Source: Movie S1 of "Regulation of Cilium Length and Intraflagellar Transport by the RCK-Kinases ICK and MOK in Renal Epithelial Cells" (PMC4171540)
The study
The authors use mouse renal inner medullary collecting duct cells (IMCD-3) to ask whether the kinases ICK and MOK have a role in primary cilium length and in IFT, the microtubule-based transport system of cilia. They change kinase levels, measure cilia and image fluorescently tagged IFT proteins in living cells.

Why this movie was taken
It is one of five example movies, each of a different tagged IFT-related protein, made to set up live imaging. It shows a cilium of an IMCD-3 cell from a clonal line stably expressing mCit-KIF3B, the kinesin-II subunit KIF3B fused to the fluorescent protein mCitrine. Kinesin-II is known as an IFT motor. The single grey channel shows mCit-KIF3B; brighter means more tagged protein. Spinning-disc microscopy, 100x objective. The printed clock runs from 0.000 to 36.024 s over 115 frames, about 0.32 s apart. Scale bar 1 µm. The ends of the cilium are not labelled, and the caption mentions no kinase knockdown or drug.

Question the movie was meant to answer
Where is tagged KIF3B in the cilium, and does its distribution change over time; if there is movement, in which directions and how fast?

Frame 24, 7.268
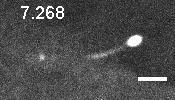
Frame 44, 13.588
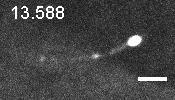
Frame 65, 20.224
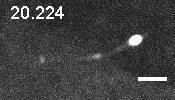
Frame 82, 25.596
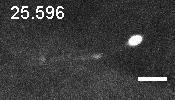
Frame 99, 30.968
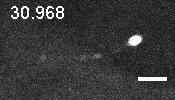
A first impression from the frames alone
Kinesin-II keeps gathering at one fixed mid-shaft site, already faintly marked before the main filling reaches it. Seen: mCit-KIF3B forms a compact focus from about 10 s (frames 33-46) that loosens and dims but stays about 1.4 µm from the large pool to the end. A weak local maximum already sits at about this place at 2.8-4.1 s (frames 10-14), before the continuous band of 5-8 s; the earlier notes missed this. Known: an IFT train moving at 0.05-0.2 µm/s would travel at least 1 µm in the 25 s for which the focus stays put. Inference: the site belongs to the cilium rather than to one passing train. Motors may pause, be tethered or exchange there, at a bend, a change in axoneme structure or a membrane contact. A steeply tilted stretch seen end-on could also concentrate signal. Persistence is secure; the early precursor is near noise.

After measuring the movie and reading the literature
A motor protein cluster parks midway along cilium
In the one cilium filmed with tagged kinesin-II, a bright patch of this transport motor forms midway along the shaft, at a place that was already faintly bright, and stays there while fading for the remaining 25 seconds; why it stays is untested.

Kinesin-II is expected to ride trains along a cilium and to collect at its ends. In the only KIF3B cilium in this paper's movies, a patch of tagged motor sits part-way along the shaft and stays. The tests that would say why cannot be run here: there is no membrane or axoneme marker, no raw frames, no bleaching and no second KIF3B cilium.

The observation holds. Measured along the traced cilium from the bright pool, the patch keeps its place at 1.36-1.46 scale-bar micrometres from frame 31 to the end, and a peak linker follows it for 26.5 s. The pool hardly moves. The early faint mark just passes a test: the highest on-axis peak in frames 1-8 and again in 9-16 lies at the same spot, with prominences of 35.8 and 42.4 against off-axis maxima of 32.7 and 33.8. That test covers image noise, not natural unevenness of the cilium.

The first reading needs one correction. The patch does not keep gathering: relative to background it peaks at 10-14 s and then falls by about 40%. Over 7-12 s its brightest point shifts from 1.21 to 1.44, away from the pool, and stops. Just before, the brightest point had been at about 1.42 and jumped, so one object sliding in is suggested, not shown. Fig 3A places the strong pool at the tip, which would make the shift retrograde; this is inference.

A special site, a train that simply stalled, and an optical effect all remain possible. The cilium curves here, and its far-end spot dims and shifts during the first 14 s as the patch forms.

Two technical points weigh against strong claims. The movie is smoothed over about eight frames, which hides crossing trains and favours static spots. The printed bar makes most cilia implausibly thin, although Movie S3 does not fit that, so distances may be understated.

The hold was found in 0 of 5 other movies, where the longest still spots last 4-9 s. None is KIF3B.

The paper reports speeds and bidirectional movement, not pauses; its Fig 4C kymograph has a lingering, undrawn feature. The nearest opened paper describes brief train pauses in algae; stoppages are also known in an algal mutant, and pauses of at most 1 s in worms. What is left as new is one long hold of kinesin-II in one mammalian cilium, an unusual case of known stalling.

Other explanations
1. One stalled train or aggregate with no special site (about 25%). For: other movies show features lingering up to about 9 s; the patch fades as one object. Against: the faint maximum at the place beforehand, itself marginal.
2. Optics: bend, tilt or focus (about 20%). For: the focus lies where the cilium curves; the far-end spot falls from 0.96 to 0.50 of background and the trace there shifts about 3 px over 0-14 s, just as the focus brightens; a tilted stretch would be fixed and could pre-exist. Against: the pool stays steady and the bright point shifts along the cilium before settling. Only a uniform marker would exclude it.
3. Running average exaggerating a brief pause (about 5%). A window of about 8 frames cannot make a 25 s feature, but it can hide trains crossing the site.
4. Cytoplasmic vesicle or neighbouring structure overlapping the cilium (about 5%). Against: on axis and continuous with the shaft band.

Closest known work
Nearest: PMC3679542 (opened, passages): in Chlamydomonas a small fraction of IFT trains pause through surface adhesion of membrane cargo. Same: a train stopping mid-shaft. Differs: IFT20/27, transient pauses, gliding flagella. Left as new: a hold of about 25 s of tagged kinesin-II at one shaft position in one mammalian cilium.
PMC11770126 (opened, passages): loss of tubulin detyrosination causes transient train stoppages at crossings; same: stops within the shaft; differs: mutant alga.
PMC5331336 (opened, passages): C. elegans IFT dynein pauses in 13-14% of trajectories, mean 0.71 s, longest 1 s, with no turnaround hotspot; differs: single dyneins, far shorter.
PMC5662288 (opened, passages): trains move without significant pauses; kinesin-II rests at the tip, then diffuses back; differs: no mid-shaft hold.
PMC3736543 and PMC11043552 (opened, passages): no fixed KIF3B or IFT site on the shaft in the passages read.
PMC5451262, PMC11043347 (search abstracts only): trains at the ciliary base.

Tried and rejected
Drift as cause (pool steady within about 1.7 px). Bleaching as the only cause of fading (background-normalised amplitude still falls). Running average as the only cause. The shear velocity search gave ambiguous peaks and the linker caught few movers, so neither was used for speeds; diagonal tracks were judged by eye in a check. No train crossing the focus was resolved, but the averaging makes that an invalid negative.

